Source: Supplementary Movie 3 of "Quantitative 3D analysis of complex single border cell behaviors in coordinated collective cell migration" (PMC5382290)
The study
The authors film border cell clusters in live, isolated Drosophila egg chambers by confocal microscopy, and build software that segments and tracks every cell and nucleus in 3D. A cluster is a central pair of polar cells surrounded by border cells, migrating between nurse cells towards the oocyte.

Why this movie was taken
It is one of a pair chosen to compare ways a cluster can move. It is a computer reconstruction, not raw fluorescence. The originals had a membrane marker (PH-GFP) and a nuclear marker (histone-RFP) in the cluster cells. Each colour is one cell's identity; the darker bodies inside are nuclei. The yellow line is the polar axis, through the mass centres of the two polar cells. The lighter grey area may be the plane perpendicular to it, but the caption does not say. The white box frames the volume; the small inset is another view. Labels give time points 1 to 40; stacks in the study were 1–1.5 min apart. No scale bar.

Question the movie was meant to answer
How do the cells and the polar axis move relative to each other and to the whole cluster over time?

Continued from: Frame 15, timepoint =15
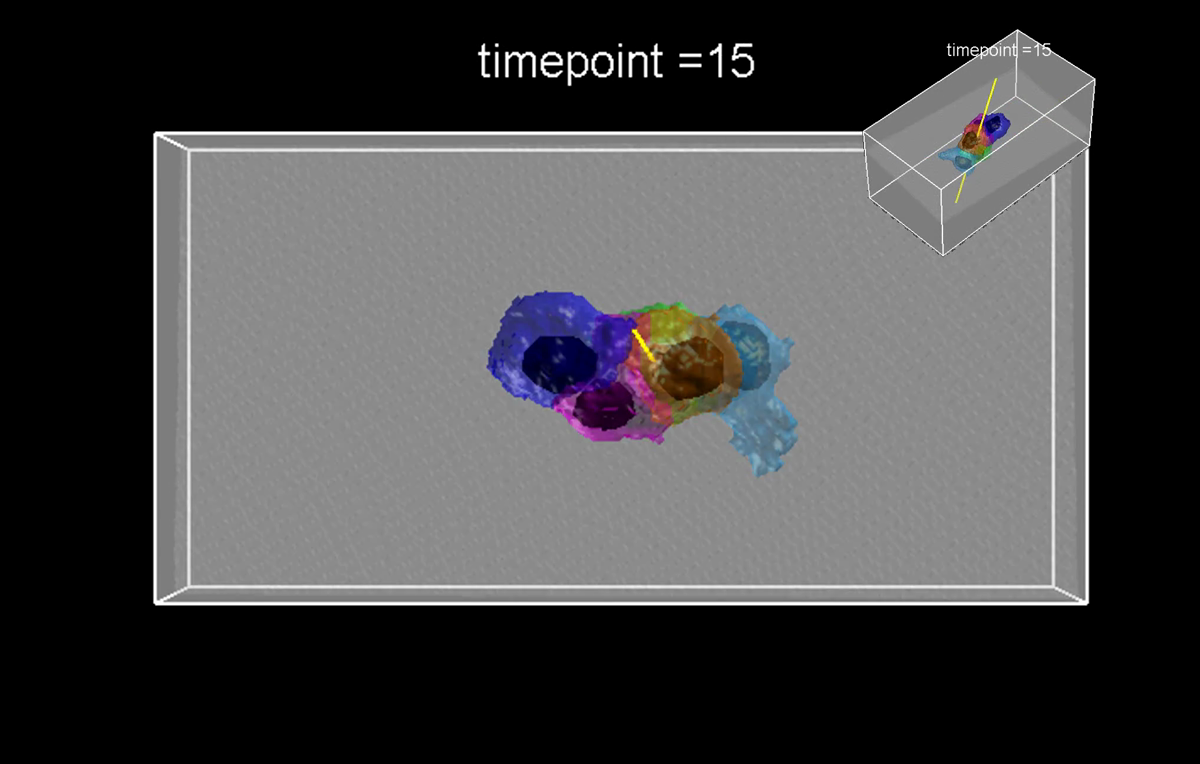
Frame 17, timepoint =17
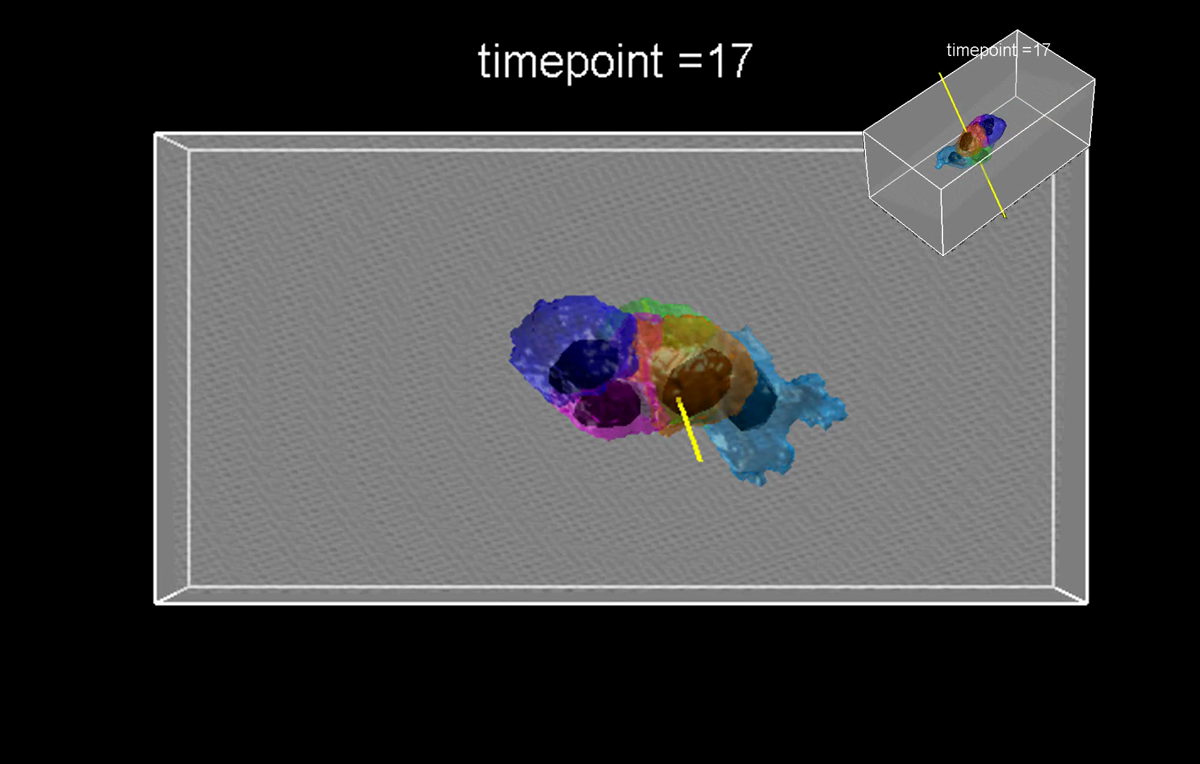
The core turns again: the polar axis passes close to our line of sight and comes out leaning the other way. Its exposed end now leaves the cluster on the flank opposite its earlier position, and the inset shows a swing of about 40°, mostly in the first step, so the pause I described at time points 14 and 15 was brief. The central cell, nearest us, drifts toward that same flank while the cell beneath it shows more on the other side, as a roll would predict. Their shifts look smaller than the axis swing, so the polar pair probably also pivots against its neighbours.

The leader steers as well. Its nucleus moves sideways toward the favoured lobe by over half its width, and a new prong grows from the lobe along the path, suggesting fresh actin assembly beyond the suspected obstacle. The rear cell advances about a third of a nuclear width and crowds its barely moving neighbour, compacting the back.

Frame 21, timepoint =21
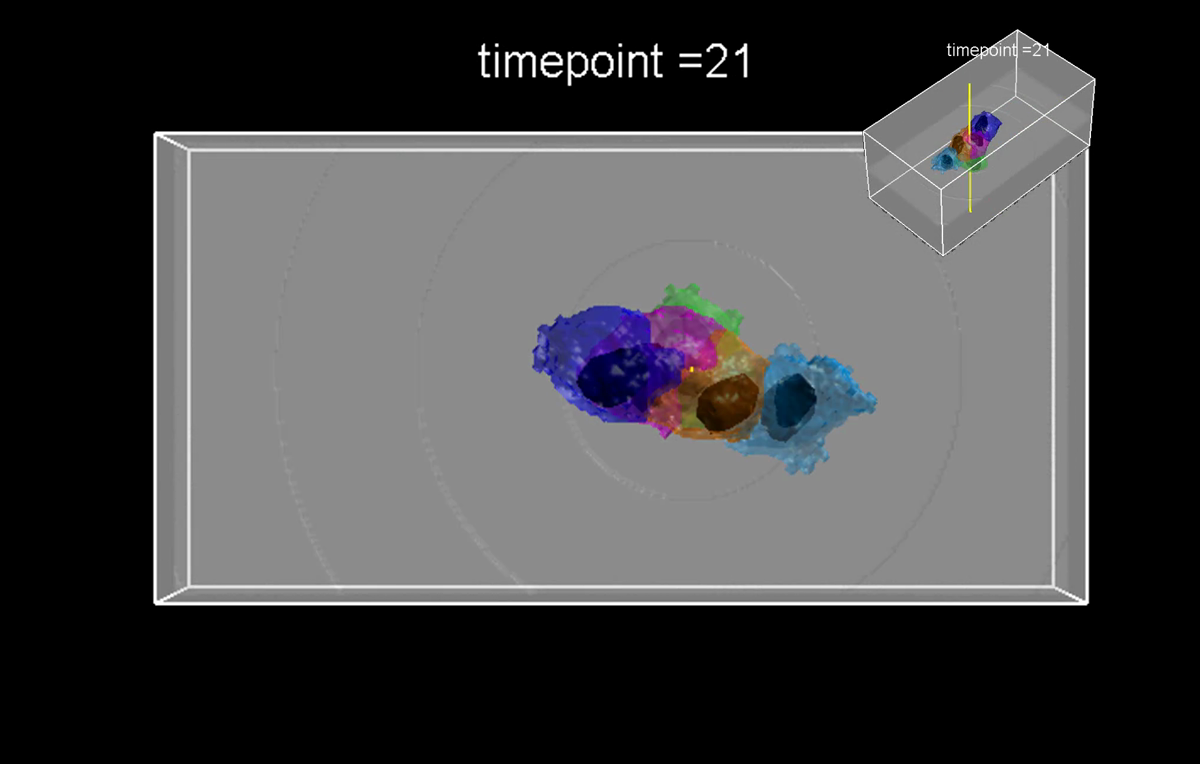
The cluster resumes its glide while the polar pair rocks back inside it. The polar axis first leans a little farther in its earlier direction, then reverses and swings almost exactly into our line of sight, shrinking to a dot; the inset shows roughly 40° of return, mostly by time point 20. The central cell does not swing back with it and still drifts slightly toward the same flank, which supports my idea that the polar pair pivots against its neighbours.

The leader pulls ahead: its nucleus emerges from under the central cell, while the central and rear nuclei advance about 0.4 nuclear widths. The cleft between its two prongs fills into a broad front, then narrows to a short forward point with side lobes. The suspected obstacle was therefore probably passed, pushed aside or never solid. The rear cell slides over its flank neighbour and hides that cell's nucleus, while the neighbour shows more on the opposite flank, so adhesive contacts still permit local slip without changing front-to-back order.

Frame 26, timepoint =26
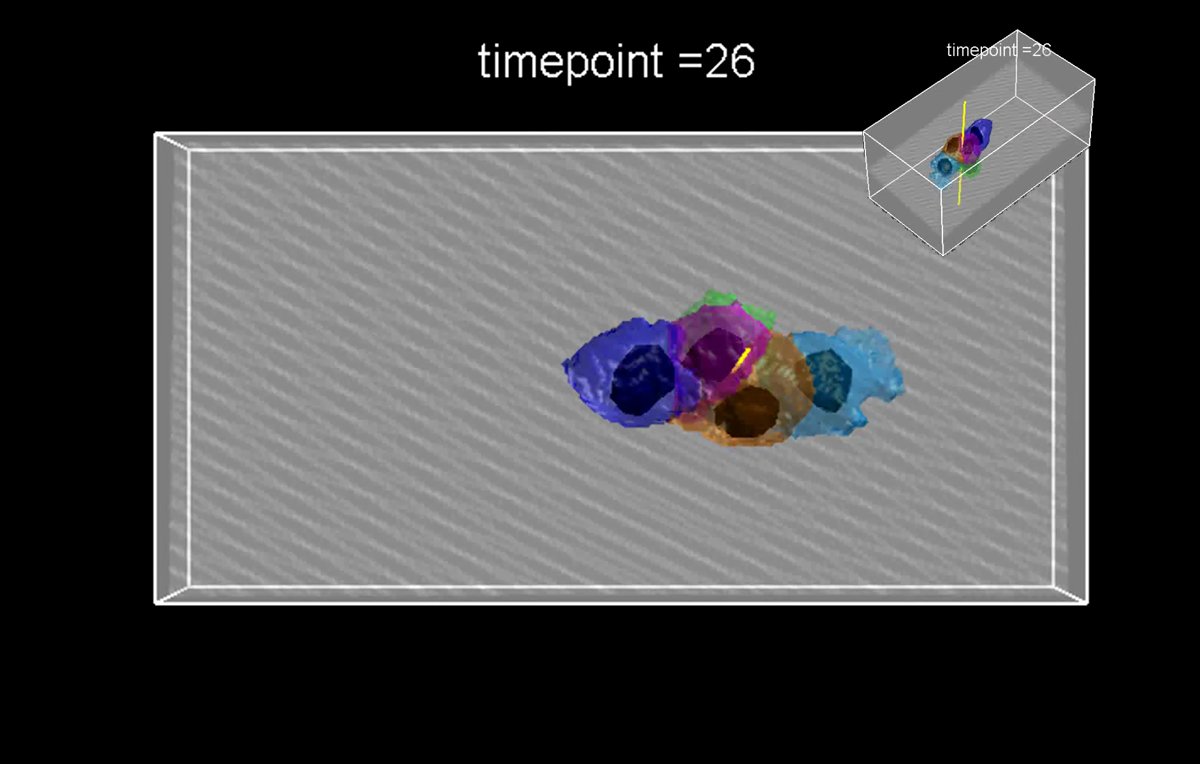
The flank cell that the rear cell had covered now moves up past it, so a neighbour exchange is under way behind the leader. Its nucleus emerges from under the rear cell and, once visible, advances about twice as far as the rear nucleus, settling beside the central nucleus. The central cell yields slightly toward the opposite flank. The covering I described at time point 21 was therefore brief, although the leader and rear cell still keep their places. Adhesion remodelling, together with pulling from ahead, probably permits this slip.

The polar axis only wobbles near our line of sight, with its largest lean at time point 24 reversing in the next step. A rigid roll therefore explains the outer cells' shift poorly; they seem to move around the core.

The leader's nucleus gains roughly three-quarters of its width and swings back into line, while the rear nucleus creeps forward steadily by less than half a width, so the cells behind the leader are being passed rather than waiting and catching up. The leader withdraws its side lobes and pointed tip, then builds a broad, notched front, suggesting renewed actin assembly.

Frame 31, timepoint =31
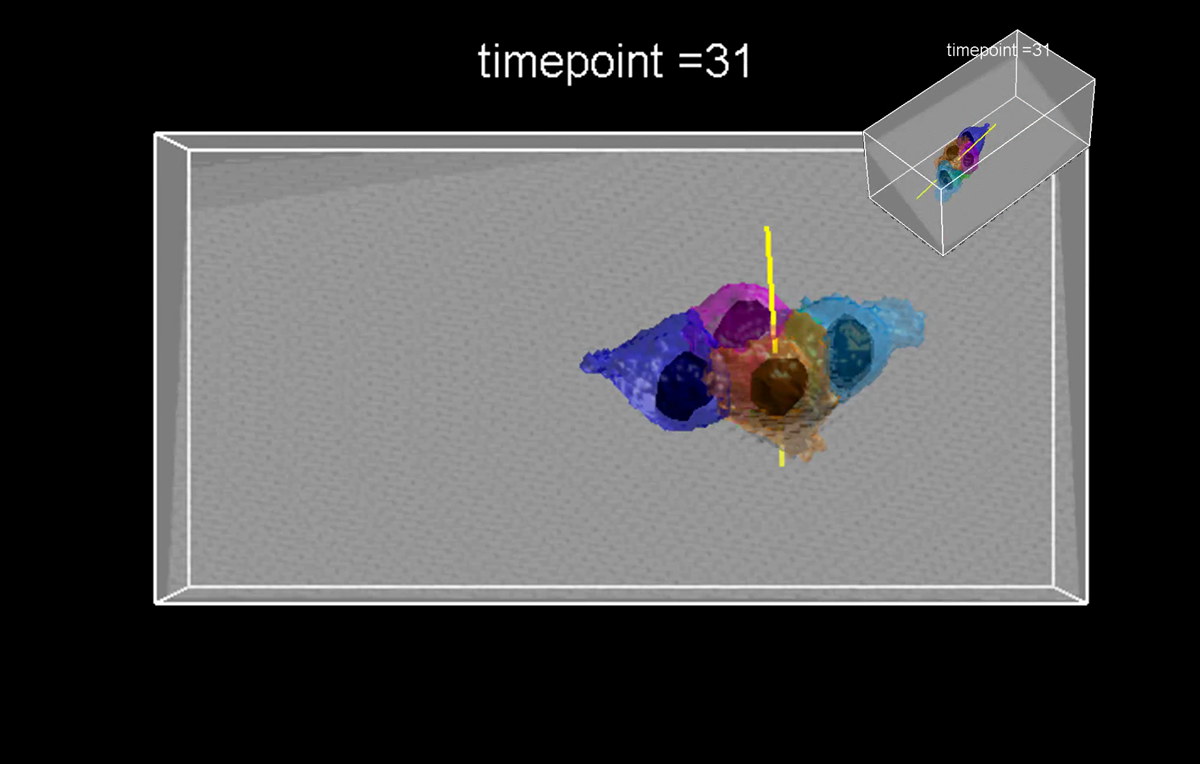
The cluster rolls about its direction of travel, and this time the outer cells turn with its core. The polar axis stays within a modest lean until time point 29, then swings quickly away from our line of sight toward the flank cell's side; the inset shows about 45° in total. The central cell, nearest us, moves the same way and comes to lie over the flank cell, which is pushed outward, while a deeper neighbour on that side disappears from view. Tight adhesion to the polar pair probably couples these cells, unlike the slip around the core I described at time point 26. The exchange has also gone no further, since flank and central nuclei advance together by about half a width.

The cluster shortens as it glides. The rear nucleus gains roughly two-thirds of a width, the leader's less, partly because the leader veers toward the same flank and builds a new lobe there. The rear cell's thin tail comes and goes, so it is unlikely to be a stable anchor.

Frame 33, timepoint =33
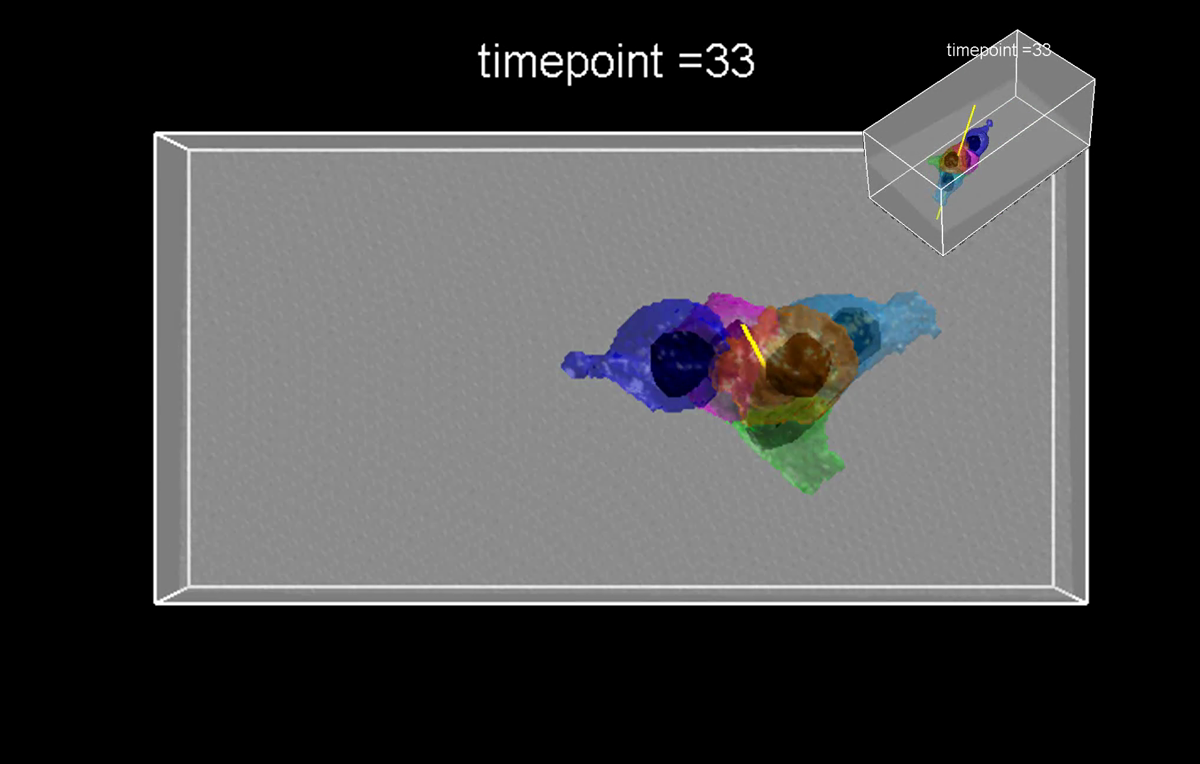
The outer cells keep rolling about the direction of travel while the polar pair swings back inside them. The central cell, nearest us, continues toward the flank cell's side, and the flank cell slides beneath it and shows a sliver on the far side. The deep neighbour that vanished by time point 31 emerges on that opposite side, its nucleus coming partly into view behind a broadening, blunt side protrusion. Yet the polar axis returns toward our line of sight, by roughly 30° in the inset, opposite to the outer cells' roll. The tight coupling I proposed at time point 31 was therefore brief at best; adhesion to the polar pair seems to allow slip.

Forward gain is uneven. The central nucleus advances about a third of its width and covers part of the leader's, while the rear nucleus gains none. The cluster lengthens at both ends: the leader's front edges forward, and the rear cell's tail draws out into a knobbed thread whose tip moves backward by about 0.3 of a nuclear width. A tail stuck to nurse cells would hold its tip still while the body was towed ahead, so this one is more probably a rearward protrusion, unless it is a segmentation artefact.

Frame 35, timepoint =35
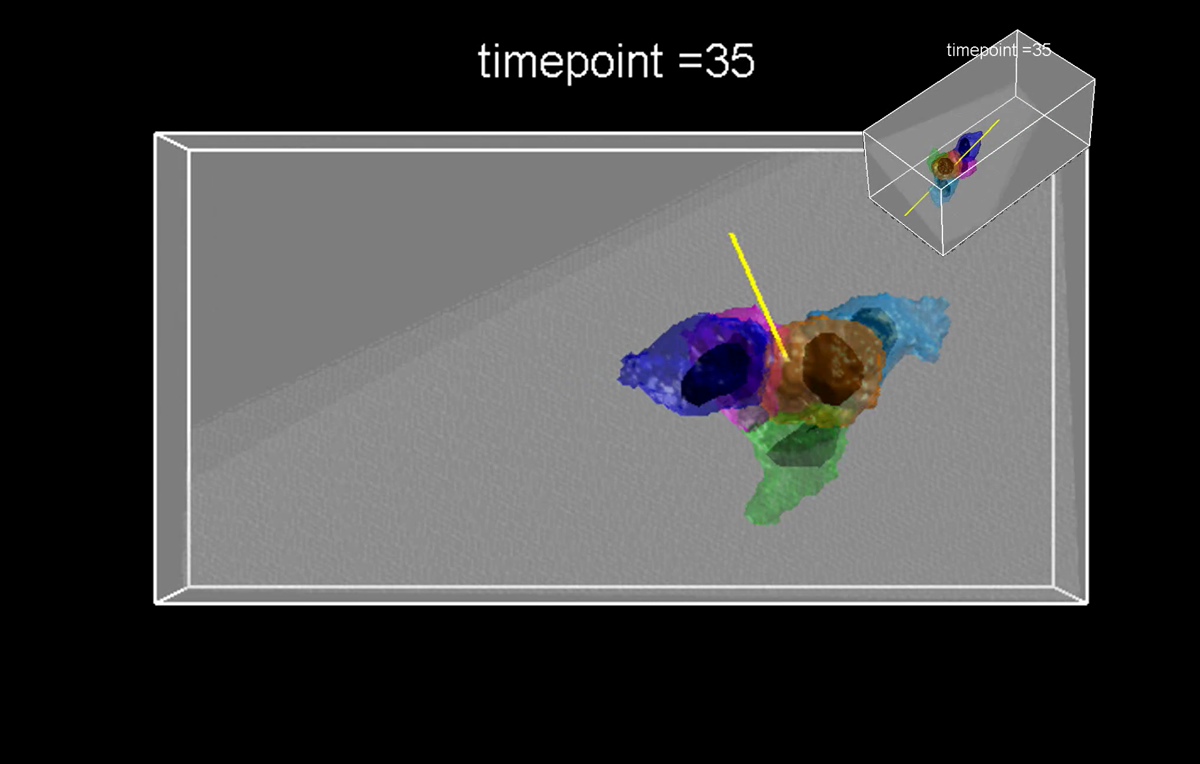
The rear cell gives up its tail and the back of the cluster closes up. The knobbed tail withdraws in one step to a short point, its tip coming forward by about 0.7 of a nuclear width, while the rear nucleus advances only 0.3 in that step. The nucleus then elongates obliquely and gains as much again. The central nucleus advances over the same interval by a little less than half a width, the leader's less, and the leader's front barely moves, so the cluster shortens. Retraction of a brief rearward protrusion, perhaps with myosin contraction behind the nucleus, accounts for this; a sudden release from nurse cells is possible but nothing here shows that the tail was under tension. As the rear cell closes up, it slides over the flank cell.

The polar axis swings back toward the flank cell's side, by about 35° in the inset in the first step, then gives back under 10°. The central cell does not follow and the flank cell retreats, so the polar pair again pivots against its neighbours.

The neighbour on the opposite side uncovers its nucleus and extends outward. Its protrusion forks, then becomes one finger angled backward, probably exploring off the path and adding little forward pull.

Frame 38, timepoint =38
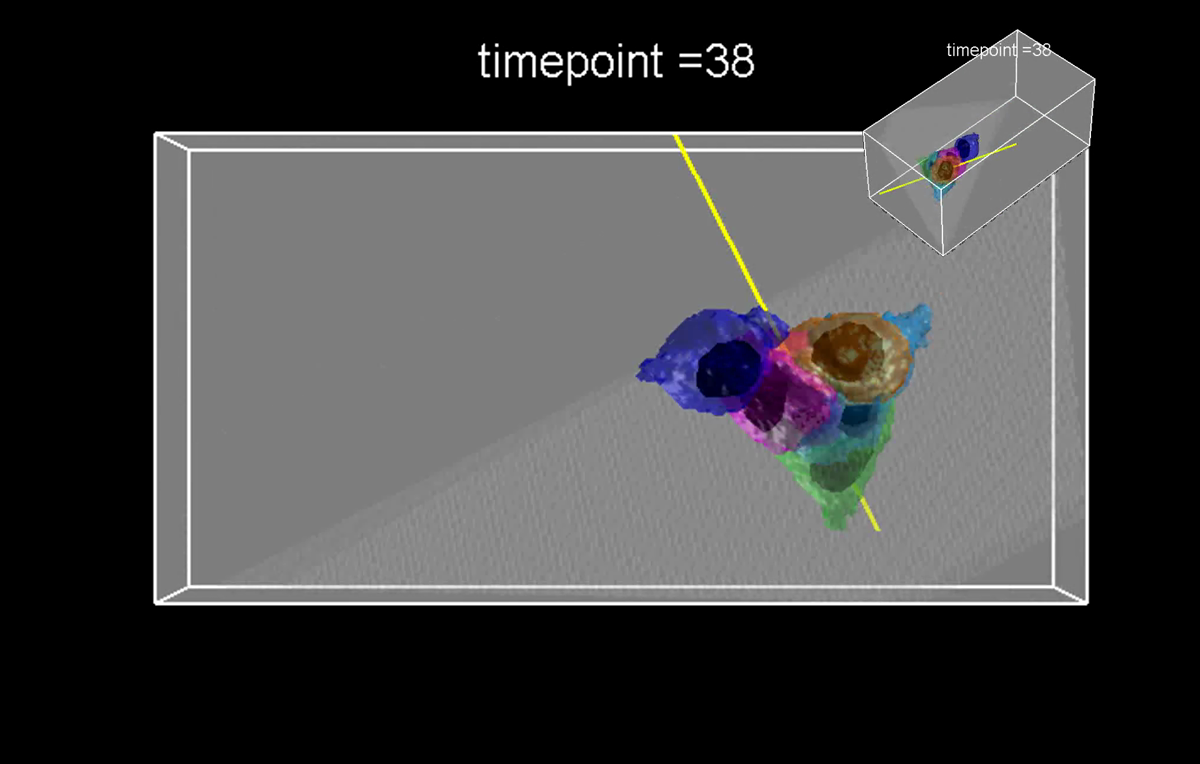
The outer cells and polar pair now roll together about the direction of travel, and the leader is drawn around beneath the central cell. The central cell, nearest us, shifts away from the side neighbour while the flank cell slides from beneath the rear cell toward that neighbour, exposing its nucleus. The polar axis wobbles by about 10° a step at first, then swings about 20° in the inset in the last step, lengthening crosswise until its far end emerges beyond the side neighbour. At time point 35 I called this pivoting against neighbours; the outer cells may simply have been lagging, with adhesion gradually transmitting the turn.

Forward movement slows as the cluster compacts. The central and rear nuclei gain only about a quarter-width, while the side neighbour gains about half, replacing its backward finger with a short outward point. The leader keeps a narrowing front lobe that withdraws slightly, suggesting weaker protrusion, but by time point 37 part of its body shows on the far side of the central cell, next to the side neighbour. Its nucleus disappears beneath the central cell and re-emerges on that side at 38, so the leader is shifting sideways while still touching the front. The central cell meanwhile puts out a short forward process at 37 and withdraws it.

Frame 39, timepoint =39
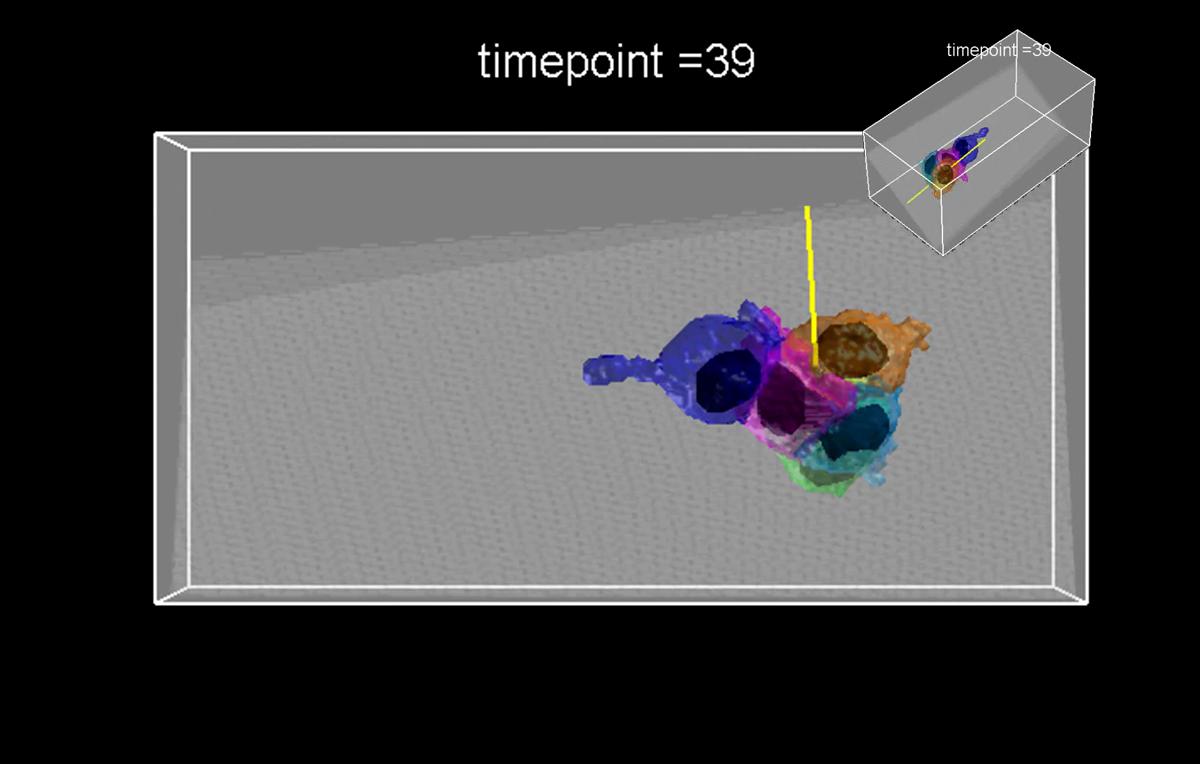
The leader loses the front and the central cell takes it over, so the front-to-back order that held for most of the movie now appears to break. The leader's forward lobe is gone and only a small side process remains; its nucleus lies almost fully exposed between the central cell and side neighbour, completing the sideways shift that began as it wrapped beneath the central cell. The central cell now carries a ragged point where the leader's lobe was. Because one outline replaces the other at the same spot in one step, part of the handover may be a segmentation boundary error.

The side neighbour retracts its point and is partly covered by the displaced leader. The polar axis reverses its last swing, by about 20° in the inset, while the central nucleus hardly moves, so the core again slips against its neighbours.

Forward progress stalls. The rear cell redraws a knobbed tail nearly a nuclear width long in one step, thrusting its tip backward without its nucleus advancing, so this tail looks actively extended, as at time point 33, not stretched by towing.

